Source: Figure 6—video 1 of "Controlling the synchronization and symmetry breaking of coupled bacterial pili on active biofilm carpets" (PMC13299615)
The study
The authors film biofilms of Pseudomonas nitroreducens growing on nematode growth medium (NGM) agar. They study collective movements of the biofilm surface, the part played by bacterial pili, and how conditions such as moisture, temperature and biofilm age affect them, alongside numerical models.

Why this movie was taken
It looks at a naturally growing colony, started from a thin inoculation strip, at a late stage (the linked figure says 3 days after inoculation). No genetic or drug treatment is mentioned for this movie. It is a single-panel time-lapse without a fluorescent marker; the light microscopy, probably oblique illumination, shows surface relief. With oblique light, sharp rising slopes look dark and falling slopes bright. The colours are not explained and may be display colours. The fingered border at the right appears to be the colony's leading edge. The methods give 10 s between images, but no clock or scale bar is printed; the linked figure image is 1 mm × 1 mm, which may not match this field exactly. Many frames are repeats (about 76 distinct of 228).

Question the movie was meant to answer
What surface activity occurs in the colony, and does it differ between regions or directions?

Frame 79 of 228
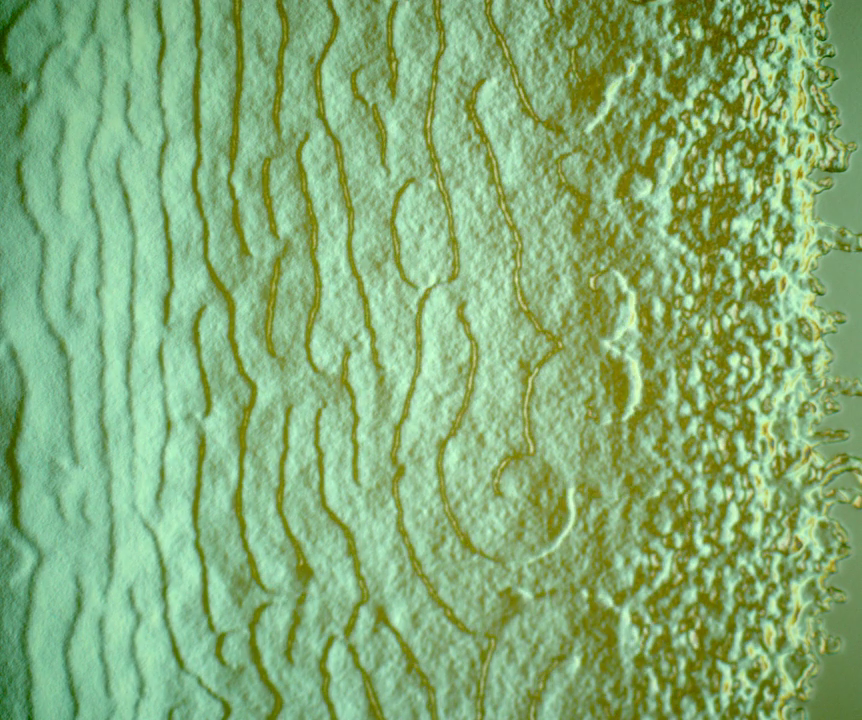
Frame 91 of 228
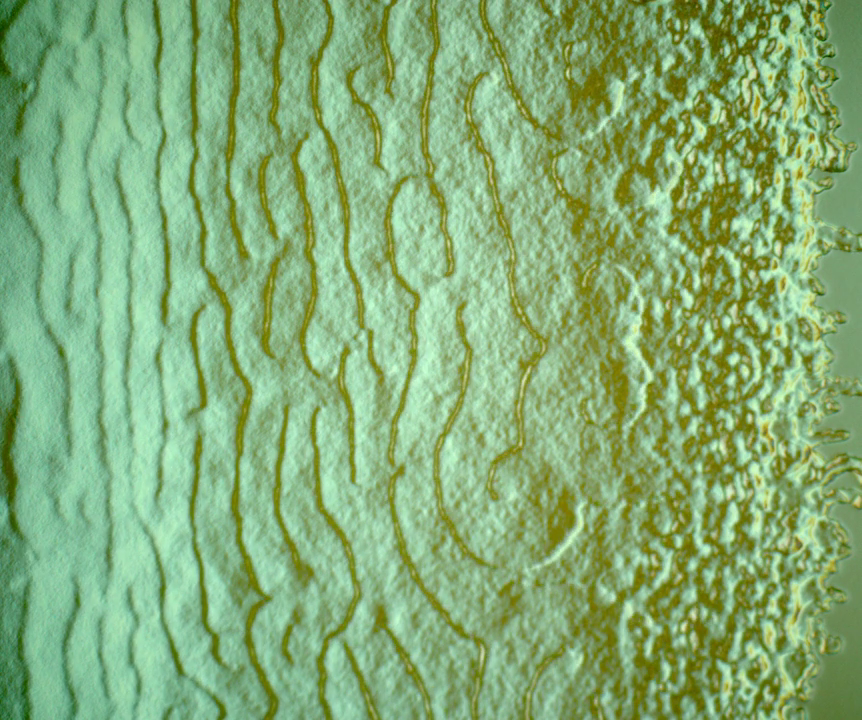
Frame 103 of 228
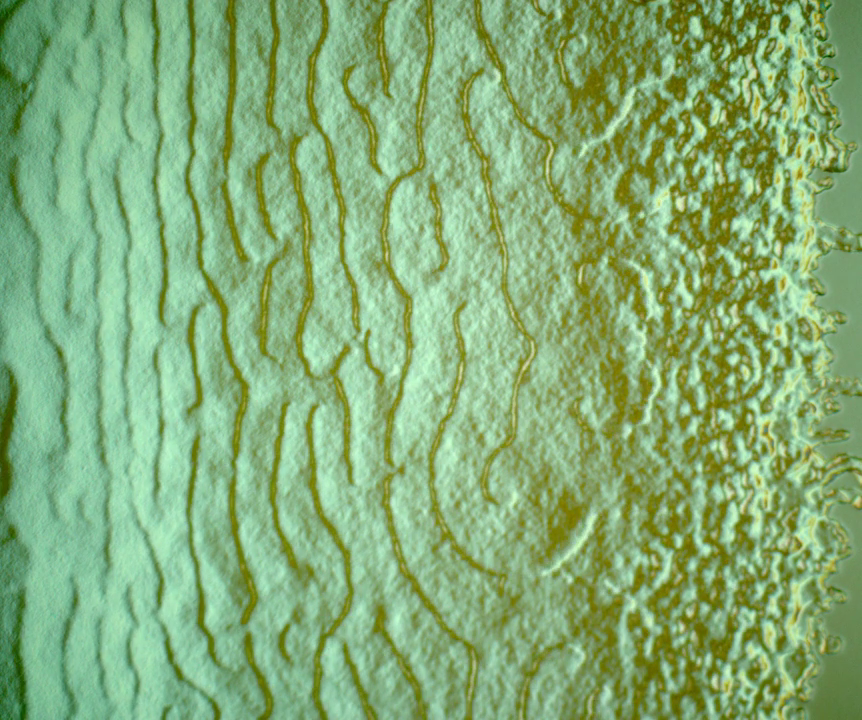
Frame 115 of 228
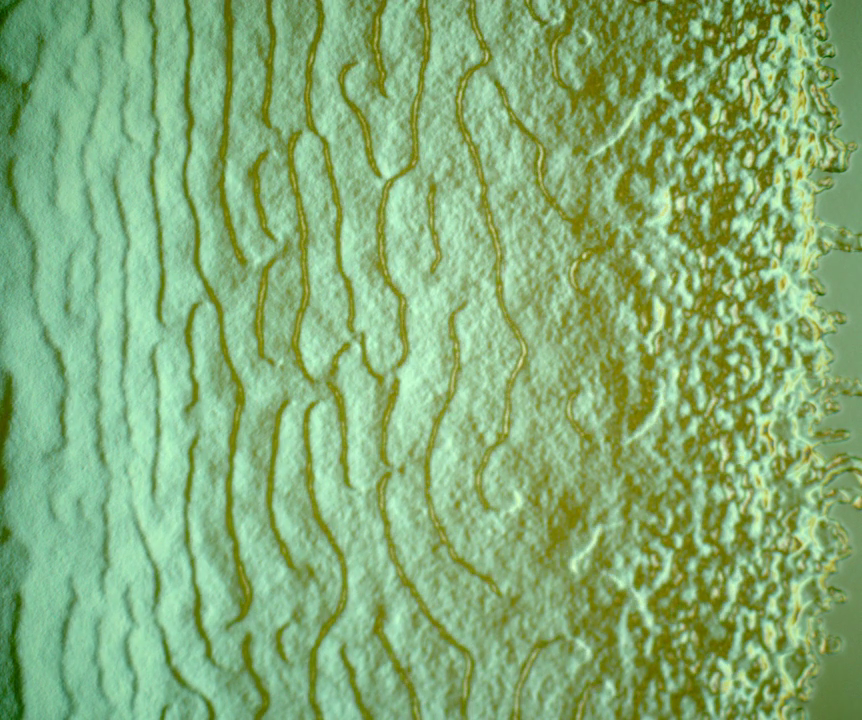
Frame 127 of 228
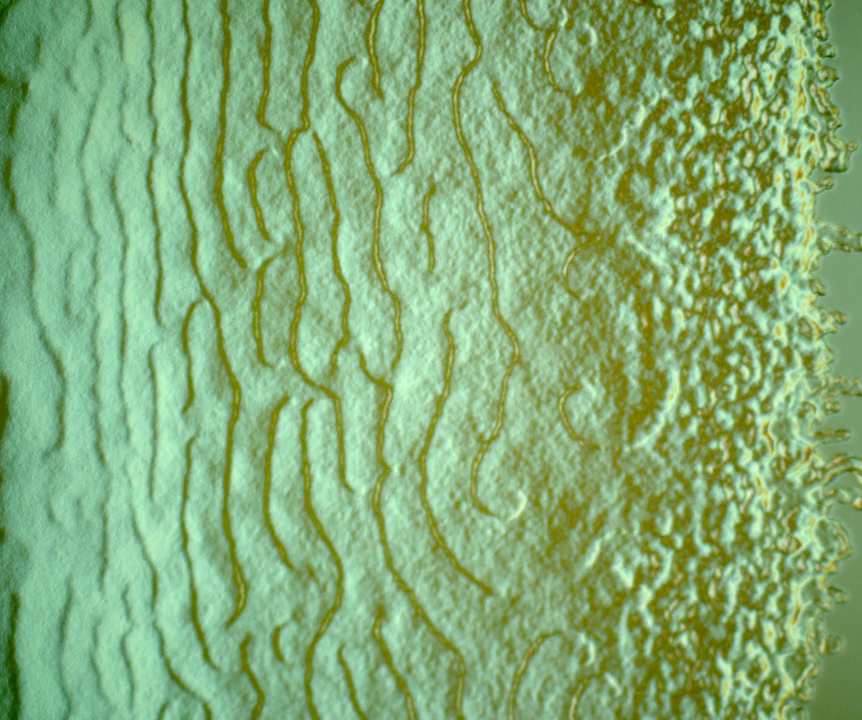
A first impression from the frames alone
A fixed surface spot knots passing fronts on successive cycles. Seen in the close-up: a dark knot or short spur sits on a front at this site from about frame 78. It stays put through about frame 127 while the front is distorted, parts and moves on. A similar knot appears on the next cycle's front at essentially the same place from about frame 205. Inference: a local difference in thickness, stiffness, matrix or cell state delays or snags the wave. This is direct evidence of fixed heterogeneity, which could also hold free ends and spiral centres in place.

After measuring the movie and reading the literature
A spot that holds up passing biofilm waves
At one tiny, stationary spot on a bacterial biofilm, one wave was seen to be held back, break, close up again beyond the spot and move on, and parts of the same sequence were seen on the waves before and after it; the film is too short to tell whether the spot is physically different or simply keeps its late timing from one beat to the next.

Waves of lifting cells sweep from the edge of this Pseudomonas nitroreducens colony towards its centre. The first reader saw one small place where a front is snagged, twice. The pixels confirm it at 1 site, on 3 successive fronts, only 1 of which is seen from start to finish. What cannot be tested here is the cause: that needs many cycles and a height or stiffness map.

The image does not drift, and the 228 frames are 76 real images. At about x 401, y 470 the incoming front is on time. It then stalls while both flanks travel on: 11.5 px behind at frame 94 and 25.5 px at frame 127. The spot stays dark for 27 images, some 60% of a cycle, whereas points 12-40 px away along the front are dark for 6-9. The front parts, leaves a dot, and closes again on the inward side by frames 121-127. A bright strip then shifts the other way towards the dot, as expected (inference) if a late patch is fired from behind. The next front trails by 11.0 px at the matched time. Frame 1 shows the end of the same sequence on the preceding front.

It is not a speck: the spot brightens between fronts and the wave itself is notched. Nor is it a lasting wave end: a search that finds over 150 elsewhere finds none here, though it would miss a brief pair.

Several measurements weaken the claim of fixed heterogeneity. The second front had not broken when the film ended, although the first had by the matched time. Long-dwell patches are not rare: 38 were found. The entire pattern nearly repeats each cycle: delays correlate at 0.93 and wave ends return to within a median 5 px. Cells that keep their own clocks would reproduce any kink. In Figure 1 video 1, long-dwell spots recur next cycle (54% against 0.3% by chance) but mostly at free ends; after 18 cycles only 4% are in place, against 30% of free ends, although such spots also become fewer. In favour, the lag here does not shrink over one cycle. I put a fixed cause slightly below even. That such sites anchor spirals is unsupported at this one.

The paper discusses nonuniformities that seed defect pairs and spirals after heating; it does not describe this healing snag in the untreated colony. Pinning by local structure is known in other excitable systems. This is a modest example of a known kind.

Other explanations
1. Phase memory without fixed structure (about 45%). Cells stay in place and each keeps its own clock, so any kink repeats next cycle. For: residual arrival delays correlate 0.93 between successive cycles, though this includes smooth front geometry; singularities move a median 5 px between overlapping windows 33 images apart, against 34 px for random points; in Figure 1 video 1 phase coherence is 0.986 after one cycle, and long-dwell spots lose their places faster than free ends do (4% against 30% after 18 cycles), though their falling number contributes. Against: coupling should smooth a 10 px kink, and the lag is not smaller after one cycle. Two cycles cannot decide.
2. Collision or reconnection of two existing free wave ends (about 5%). The front is one smooth line before it snags (frames 46-58) and no lasting singularity is found there.
3. Speck on the optics or a static dark grain (under 3%). The site's 5x5 mean rises to +16 against local background at about frame 25 and to about +3 at about frame 163, between fronts, and the notch is a real displacement of the front. A weak static grain could add to the darkness of the dot.
4. Display artefact (under 3%). The methods mention false-coloured difference images laid over originals. A stationary spot would not arise from frame subtraction.

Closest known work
Nearest, opened: PMC13299615 (the source). In the same biofilm, nonuniformities nucleate defect pairs and spirals after heating. Same: local sites disturb waves. Differs, and all that is left as new: one site in an untreated colony where a front is transiently delayed, breaks and heals with no lasting spiral.
PMC8479871 (opened, passages on pinning): PIP3 waves on Dictyostelium membranes are guided, and their singularities pinned, by the cell contact perimeter. Same kind: fixed local structure shapes waves. Differs: lasting pinning of singularities at a boundary.
PMC13441843 (search abstract only): simulated excitable medium with patches of intermittently inactive cells that disturb propagation.
PMC4764807 and PMC5434080 (search abstracts only): spiral or scroll waves pinned to cardiac heterogeneities.
PMC6408547 (search abstract only): cell inhomogeneity forms Dictyostelium wave centres.
The P. aeruginosa pili-driven spiral-wave paper the source cites (Liu et al. 2024a) was not found in the searches and was not read.

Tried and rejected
Longest-dark-run map on raw threshold: swamped by static grain, rejected. Per-pixel baseline version: the site is at the extreme, but 38 patches of at least 10 px pass the threshold, many beside gaps where fronts have ends, so dwell alone is not specific. Arrival-delay correlation between cycles (0.93): rejected as proof of heterogeneity because it mostly reflects smooth front geometry and a periodic pattern. Singularity test: finds 152-176 elsewhere, none lasting at the site, but is blind to short-lived pairs. The idea that this knot holds a spiral centre or lasting free end: no support. Free-end-free snags in Figure 1 video 1: too few to test. Figures 3 and 7 movies: no usable periodic signal.

